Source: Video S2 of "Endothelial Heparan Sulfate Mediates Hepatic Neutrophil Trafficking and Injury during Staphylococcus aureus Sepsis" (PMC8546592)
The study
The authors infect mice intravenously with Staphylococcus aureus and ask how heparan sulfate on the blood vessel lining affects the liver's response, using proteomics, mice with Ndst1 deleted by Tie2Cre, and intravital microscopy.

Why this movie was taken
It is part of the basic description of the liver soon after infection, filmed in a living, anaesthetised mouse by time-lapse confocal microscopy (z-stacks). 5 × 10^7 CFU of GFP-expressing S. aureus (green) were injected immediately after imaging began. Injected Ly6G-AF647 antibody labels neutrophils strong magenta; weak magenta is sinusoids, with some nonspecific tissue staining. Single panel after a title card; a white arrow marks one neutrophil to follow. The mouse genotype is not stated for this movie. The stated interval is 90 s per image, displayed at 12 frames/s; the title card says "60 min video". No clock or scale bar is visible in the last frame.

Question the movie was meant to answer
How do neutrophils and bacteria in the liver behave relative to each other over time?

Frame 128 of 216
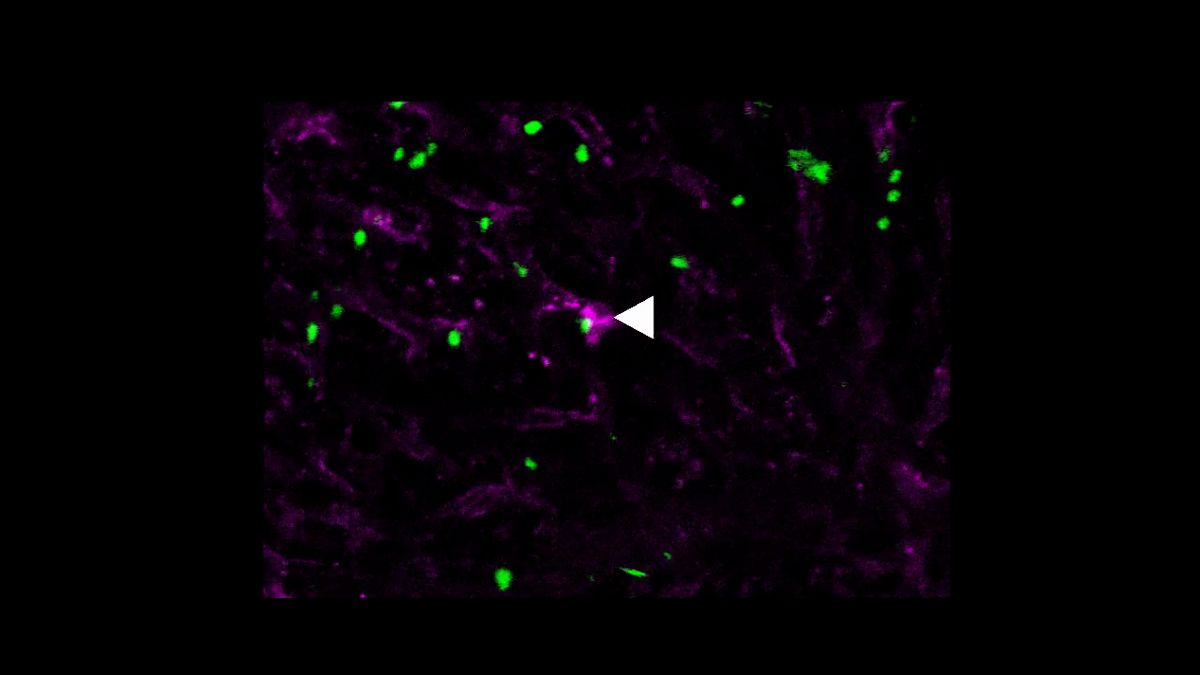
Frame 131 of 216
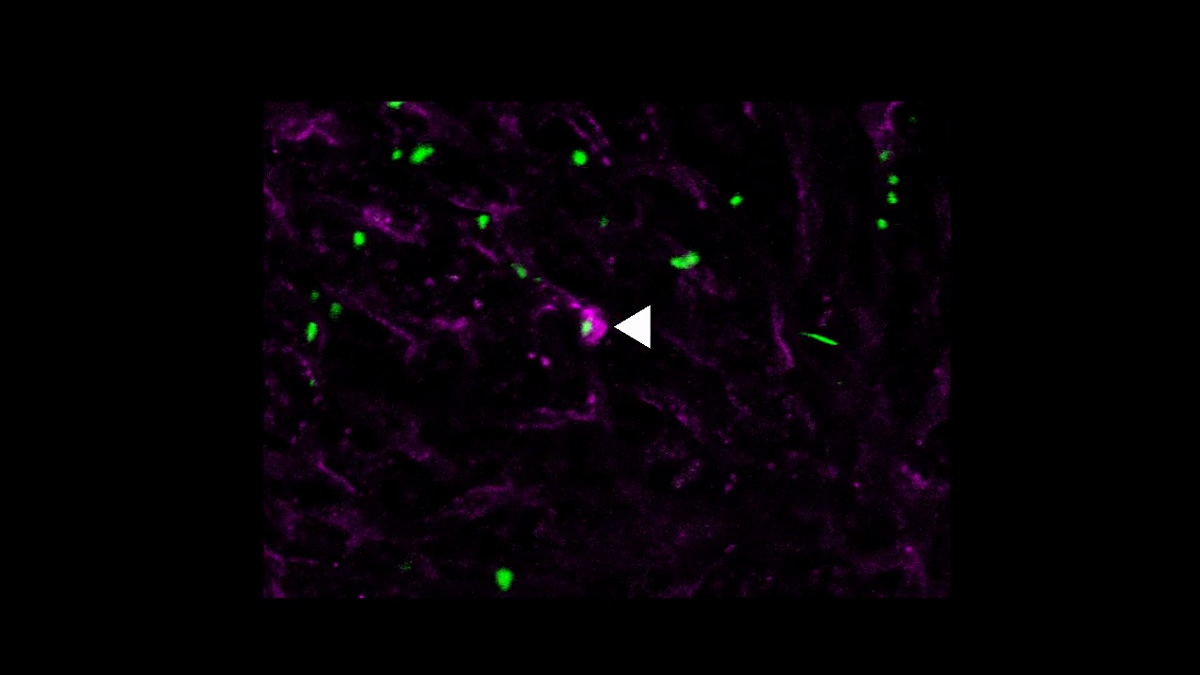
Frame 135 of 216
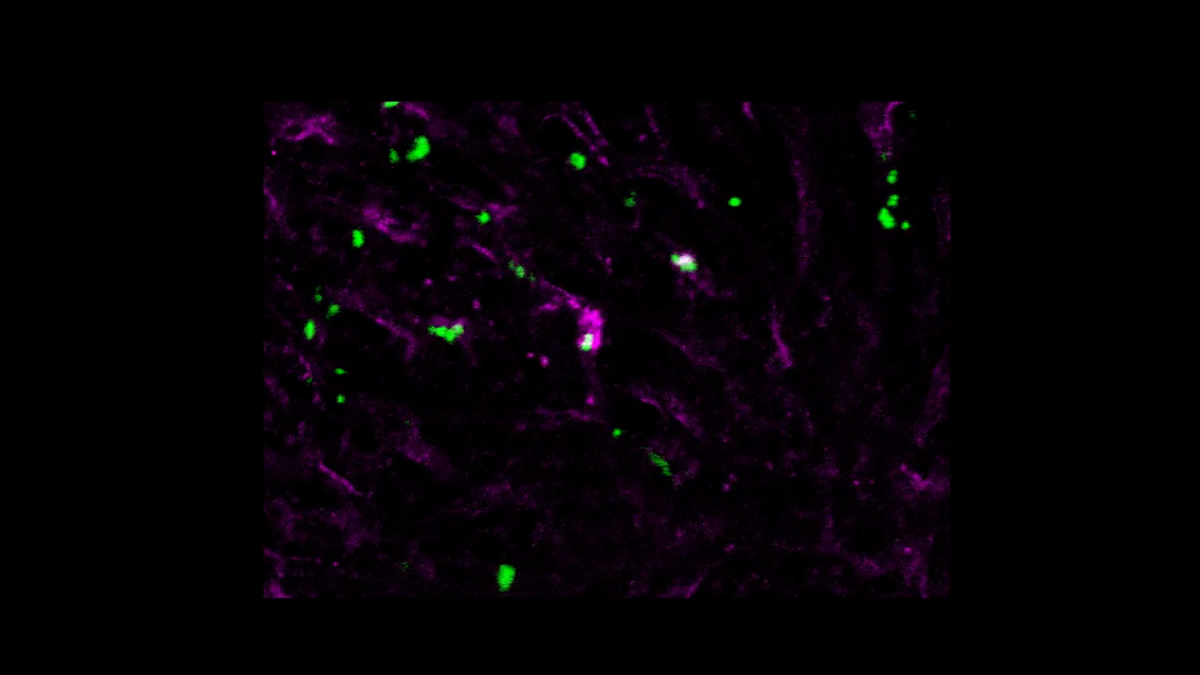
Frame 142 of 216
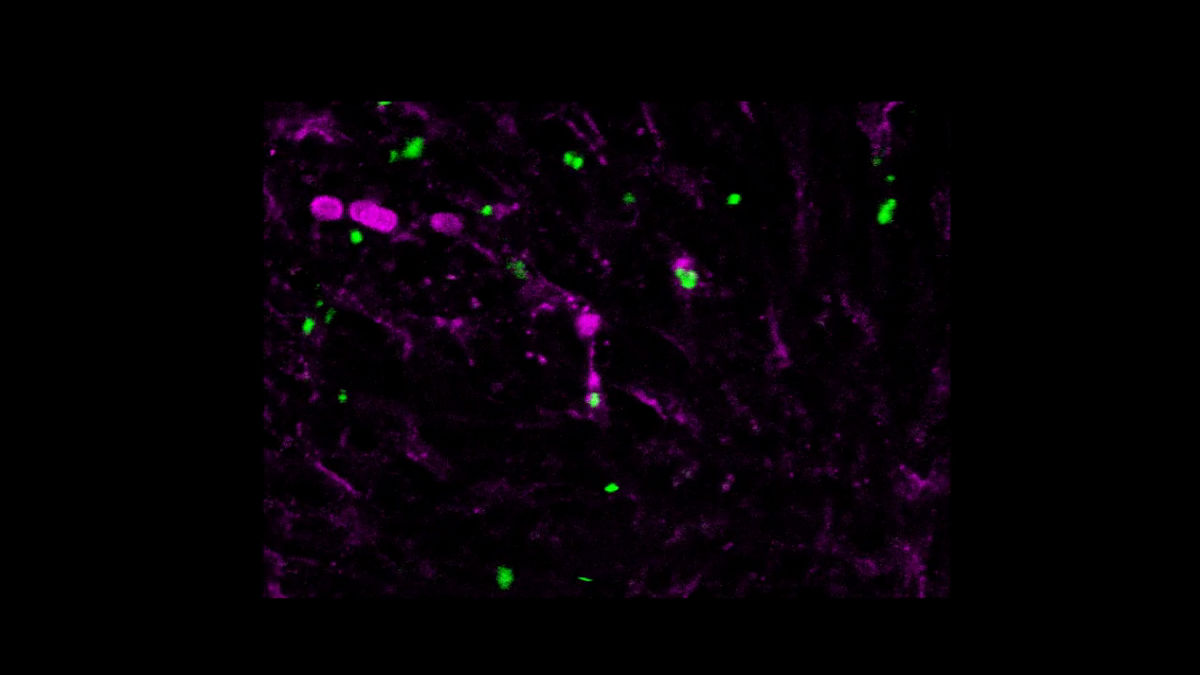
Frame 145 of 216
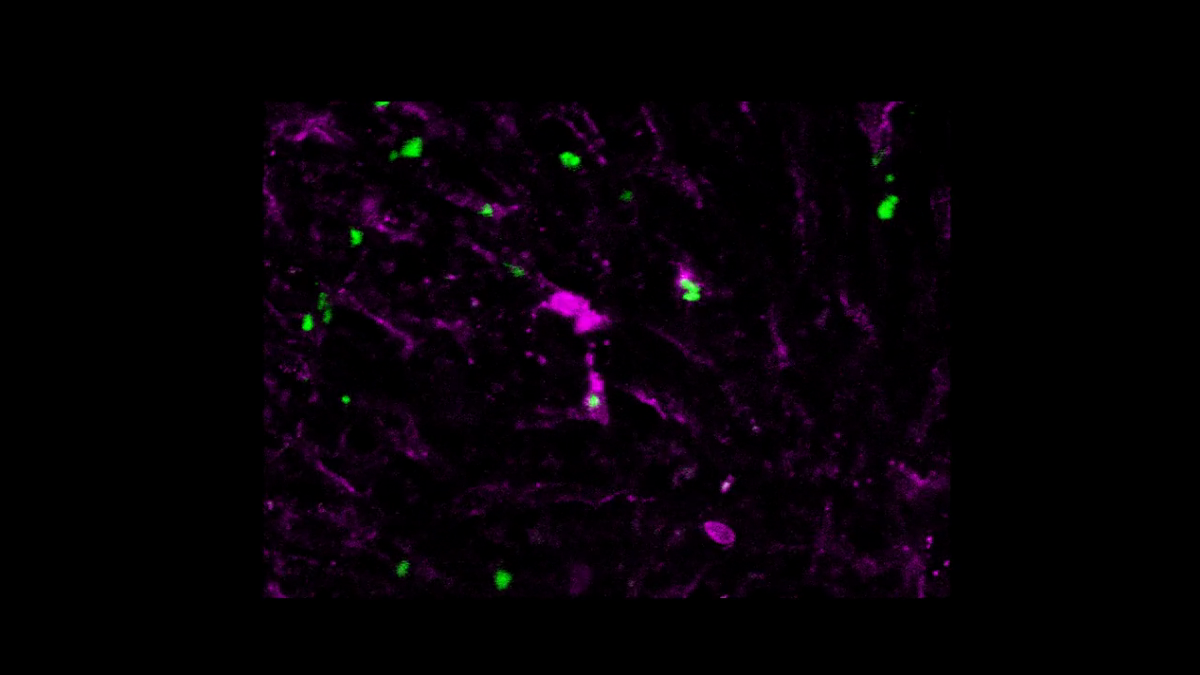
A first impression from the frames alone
Crawling neutrophil leaves a long-lasting Ly6G-positive footprint of beads on its old resting site and path. At 123-126 the branch shows the neutrophil body and no beaded arc. From 128, as the cell gathers around its bacteria, a thin beaded Ly6G arc appears where its trailing end had lain. It keeps its place to 210, about 50 min at the stated interval. From about 167 a thicker column also stays on the path the carrier took. The notes discuss the column, but not that the arc matches the earlier cell footprint. Neutrophils are known to shed membrane strands and particles when they adhere and crawl. Such deposits left by a bacteria-loaded cell in liver sinusoids could mark the wall with adhesion molecules or chemoattractants. Stained endothelium or a second adherent neutrophil could explain part of it, mainly the column.

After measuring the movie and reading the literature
A crawling liver neutrophil leaves stained material behind
In one infected mouse liver, a neutrophil carrying bacteria squeezed down a narrow vessel path that had been dark and left a stained, slowly breaking strand for about half an hour, resembling the membrane trails and beads neutrophils are already known to shed, although a second neutrophil may have contributed.

One neutrophil carrying bacteria left stained material where it squeezed through a liver vessel. Two needed tests cannot be run: the arc was hidden under the cell at the start, and there is no nuclear, membrane or endothelial label to say what the material is.

The first reader pointed to a beaded arc at the old resting site. It is real and lasts to the end, about 51 minutes. But 561 of its 672 pixels were covered by the cell at first, its left limb was already faintly stained, similar beads existed elsewhere, and one spot in it comes and goes. Uncovered old staining is about as likely as a footprint.

The column on the path is better evidence, because that path was visible and dark beforehand. In this single case its signal was 17-27 before entry, 150-175 as the cell came in, and 139-196 in the last seven stacks, about 30 minutes or more after the bacteria had moved on. Boxes beside it stayed at 0-26. It thins and breaks into beads. Against a simple deposit, another neutrophil joined the branch at stacks 9-11 and the column's centre shifted, so I give a stretched second cell about 30%.

Does it repeat? One clear beaded strand appears at a departure in Movie S1 and one in the Tie2Cre+ part of Movie S3; the latter site went from 5-17 to 109-154. A wider count over all films flagged remaining signal after 23 of 77 long stays and 15 of 132 short ones. I do not build on that difference. The detector did not register the original column, counts cells more than once, and most of the 37 hits I viewed were cells still present, neighbours or focus jumps. Most departures left nothing above threshold. I therefore withdraw my earlier contrast between lingering and passing cells. The sterile-injury film gave only eight short visits and is not a fair control.

The source paper reports bacteria carriage, not residue; I viewed Figs 3, 4, 5 and S2 and read the relevant text. The phenomenon is established: a review shows Ly6G-labelled neutrophil migrasomes in living mouse liver and describes beads on a string, and detached neutrophil trails form in vitro after stimuli including S. aureus. What is left as new is one bacteria-carrying example with a half-hour residue. Cause, attachment, cargo, need for bacteria and effect on later cells are untested.

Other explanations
1. Column is partly a second, very stretched adherent neutrophil: about 30%. For: another cell joined at stacks 9-11 and a thick segment stayed; centroid shifts. Against: the path was already lit at stacks 6-8, and the segment thins and beads over 30 min.
2. Arc is old wall staining or older deposits uncovered when the cell moved: about 45% for the arc. For: left limb already stained, similar beads present at the start. Against: the bright part fits the first cell's outline. Does not explain the column.
3. Later visitors added to or disturbed both: likely in part (arc spot at stacks 9-10).
4. Focus, drift or scaling: under 5% for dark-then-bright path; off-path boxes do not follow it. It does explain changes over frames 167-196, and false detector hits at the jumps.
5. NETs, platelets or antibody-stained debris: about 10%; not testable with two channels.

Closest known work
Nearest: PMC11473597 (opened by passages), a migrasome review. Its Fig. 1D is intravital imaging of a neutrophil and neutrophil-derived migrasomes in mouse liver, detected with Ly6G-PE; it also describes beads-on-a-string retractosomes from circulating neutrophils. Same: organ, label, cell, beaded material. Left as new: only an S. aureus-carrying example followed for about 30 min.
PMC7806483 (opened by passages): elongated uropods detach and leave neutrophil-derived trails, integrin dependent, S. aureus among the stimuli; trail imaging read was in vitro.
PMC11031483 (opened by passages): Ly6G-positive particles at cremaster endothelium in endotoxaemia, none adhering in healthy mice; cites elongated neutrophil-derived structures (Marki 2021, not opened) and liver migrasomes (Wu 2021, not opened).
PMC10431918 (opened by passages): uropod elongation and delayed detachment in extravasation; no bacteria-carrying sinusoid case.
PMC4928115 (abstract only): tethers and slings of rolling neutrophils in vitro.

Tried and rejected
Dropped the claim that lingering cells deposit and passing cells do not: 23 of 77 versus 15 of 132 comes from a detector that did not register the S2 column and whose hits are mostly not residues. One S1 short visit (363,326) was also followed by a streak. All 3 flagged S2 long stays were bacteria-linked or focus-jump hits, not the column. Searched for the S2 field in S1 and S3 for an earlier view and scale: best correlations 0.32-0.35, no match, so no micrometres. Arc before-versus-after brightness rejected as proof because the cell covered it. Cells that simply stayed (S1 370,443; S3 part 2 628,134) were excluded by eye. Six of nine searches gave no close match.

